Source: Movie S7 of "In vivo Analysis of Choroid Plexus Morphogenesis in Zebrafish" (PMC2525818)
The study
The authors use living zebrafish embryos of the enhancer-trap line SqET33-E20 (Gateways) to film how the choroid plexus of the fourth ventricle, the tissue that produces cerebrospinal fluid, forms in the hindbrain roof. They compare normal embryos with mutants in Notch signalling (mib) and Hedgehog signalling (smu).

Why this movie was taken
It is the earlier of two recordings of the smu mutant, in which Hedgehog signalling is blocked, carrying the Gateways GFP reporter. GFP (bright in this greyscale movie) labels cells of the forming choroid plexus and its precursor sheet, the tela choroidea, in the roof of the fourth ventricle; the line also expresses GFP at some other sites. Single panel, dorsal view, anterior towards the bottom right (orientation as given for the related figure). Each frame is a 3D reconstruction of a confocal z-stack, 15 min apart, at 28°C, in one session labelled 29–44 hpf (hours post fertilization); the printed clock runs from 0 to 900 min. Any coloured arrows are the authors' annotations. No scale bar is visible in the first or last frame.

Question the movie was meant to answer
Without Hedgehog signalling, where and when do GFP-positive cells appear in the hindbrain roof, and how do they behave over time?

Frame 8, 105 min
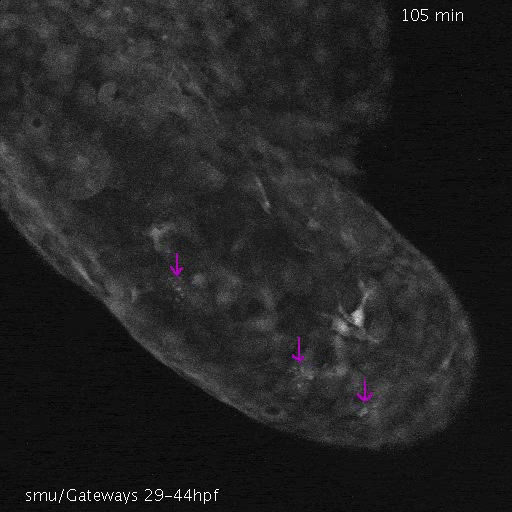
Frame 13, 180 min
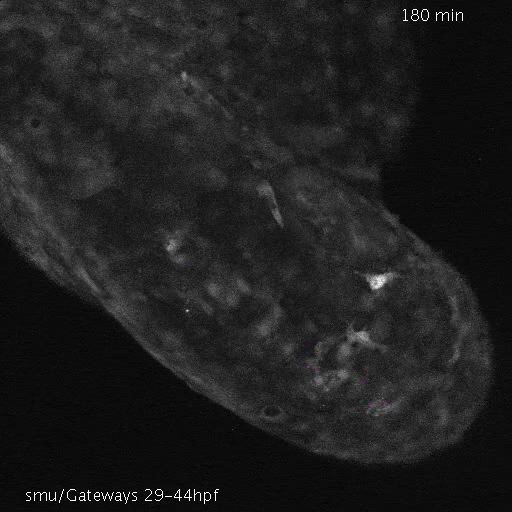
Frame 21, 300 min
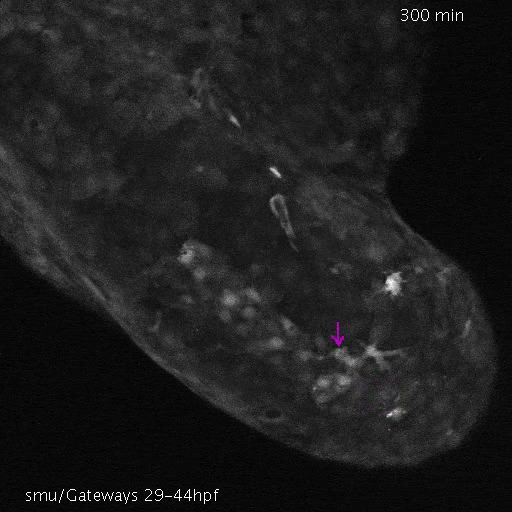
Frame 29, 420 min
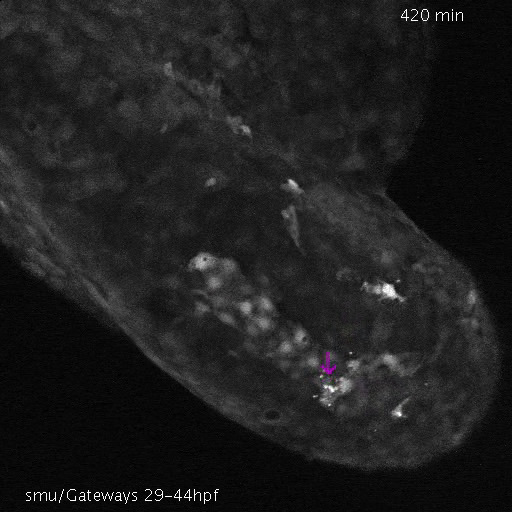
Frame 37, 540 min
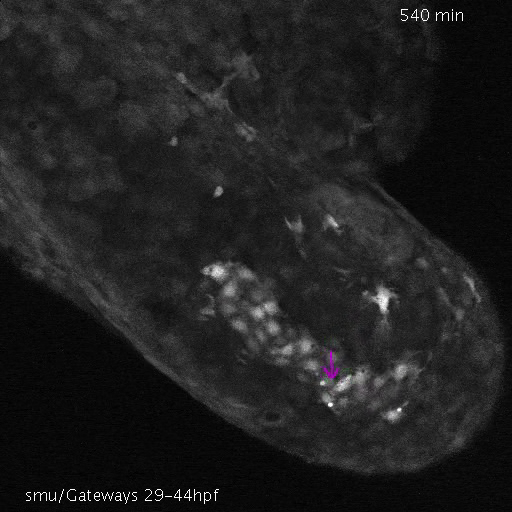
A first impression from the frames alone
Cell death recurs in one small neighbourhood of the roof rather than randomly along it. Seen: fragmentation occurs around the middle site at 75-120 min, fine puncta reappear there at 225-255 min, the cell beside the star-shaped one leaves specks at 330-345 min, and the adjacent rounded cluster becomes a spray by 405 min. All lie within a few cell widths once tissue drift is allowed for. The caudal half shows much less fragmentation after the early posterior site. The neighbourhood later fills with living labelled cells. Inference: this may be a local Hedgehog-dependent survival zone, a rhombomere-related domain, or death that raises the chance of death next door. The authors marked the deaths, but the notes treat most as separate sites.

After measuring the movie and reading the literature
Repeated cell breakup at one brain-roof spot
In one Hedgehog-blocked zebrafish embryo, two of five marked cell break-ups in the brain roof fell on nearly the same spot about five hours apart, which so few events cannot distinguish from chance.

The tests that would settle this claim could not be run: positions of death in several smu embryos and siblings, rhombomere markers, and a death reporter. What follows rests on five marked events in one embryo.

The choroid plexus precursor sheet here forms as a narrow midline band, and some of its cells break into bright fragments, marked with purple arrows. The first reader's point is that they recur in one neighbourhood. Following the tissue as it drifts, two of five sites coincide: the middle site of 75-135 min and the spray of 375-540 min come within 7 pixels or less, under half a cell spacing. They form separate bouts: seven puncta at 120 min, none or one at 150-180 min, two to four until 360 min, and up to thirteen at 420 min, with rounded labelled cells present between. A third event lies just over two cells away. The other two, posterior and far-anterior, do not belong. The puncta near 225-255 min are real grey specks but may be old debris.

Five events do not show clustering. Labelled cells are evenly divided along the band; four of five events in the front half has p=0.19. Mean distance (p=0.23) and closest triple (p=0.37) are unremarkable. Only the closest pair stands out, p about 0.04, uncorrected and best of five statistics; two of five random draws share a site 28% of the time. The blind puncta count, 300 in front and 74 behind, favours the reader but repeats the same debris, and the detector fires as often in wild type.

In the later smu movie the one marked death is posterior. In a fixed 36 hpf smu embryo, TUNEL spots flank the whole band; a group of double-positive fragments near the anterior tip is suggestive, but others lie in the middle and posterior. Wild type has its TUNEL line farther forward, at the cerebellar edge.

I favour scattered apoptosis with a chance coincidence (about 66%), then double-counted debris (19%). Regional vulnerability and local contagion together have about 15% and are untested here. The passages I read report the deaths and attribute them to Hedgehog loss, without positions. Apoptosis-induced apoptosis is known elsewhere, and death of roof cells that fail to contact the rhombic lip is known in normal zebrafish. What is left as new is one close pair of events.

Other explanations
1. One death counted more than once, as debris persists, drifts or is engulfed (about 19%). FOR: the 225-255 min puncta are few and 15-20 px from M; puncta at the site never return fully to zero after frame 13; site A carries persistent bright debris or a bright cell body from about frame 6 past frame 40. AGAINST for C: a bright rounded cluster breaks into strong new spheres at frames 27-31.
2. Regional vulnerability, rhombomere-related or anterior (about 8%). FOR: 4 of 5 sites anterior; the anterior double-positive group in the fixed smu embryo. AGAINST: p=0.19; P and the S8 death are posterior; TUNEL along the full length. The wild-type TUNEL line lies in front of the labelled sheet. No rhombomere marker: untested.
3. Death raising the risk of death next door (about 7%). FOR: M and C coincide; S is 2.3 cell spacings away. AGAINST: bouts 4-5 h apart with rounded labelled cells present between; causation untested.
4. Compression residue of arrows: rejected for the main bouts and the puncta, which are achromatic and brighten at frame 16; it does blur the mid-site in frames 11-19.
5. Detection bias: the later, brighter posterior band may hide fragments, and the contrast-relative detector could miss them. Not excluded.

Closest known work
Nearest: PMC2525818, the source (keyword passages and two figures opened): same movie, the same five deaths marked, death attributed to Hedgehog loss. What is left beyond the passages read is only the drift-corrected position: 2 of 5 coincide, not shown to exceed chance.
PMC3779319 (passages opened): apoptotic cells induce further apoptosis through Eiger/TNF in fly wing discs and mouse hair follicle; same idea as rival 3, but massive induced or cohort death in other tissues.
PMC6395062 (passages opened): zebrafish fourth-ventricle roof; veil daughter cells that fail to contact the rhombic lip are extruded and die (n=3 divisions); same tissue, not Hedgehog and not recurrence.
PMC4226144 (passages opened): choroid plexus enhancer trap; cites Hedgehog work, nothing matching.
PMC2528000 (opened; no match for apoptosis or Hedgehog).
Huang 2009, PMC2709062 (could not be opened; title only, from the PMC4226144 reference list): a Shh-regulated epithelial progenitor domain of the hindbrain choroid plexus.

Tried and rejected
Dense optical-flow registration returned no output, replaced by local window tracking. Raw small-spot detection picked up cells, noise and edges, replaced by a contrast-relative detector. That detector does not separate controls from the mutant: 19-65 spots per sampled frame in wild type S3 and 1-25 in S2, against 10-32 in the mutant. It fails as a death count or control. Its axis position used an approximate linear drift. The no-jitter closest-pair p of 0.000 was rejected because cell detections cannot lie closer than the minimum detection distance. Arrow residue rejected. TUNEL distribution and the S8 position were judged by eye, not counted.

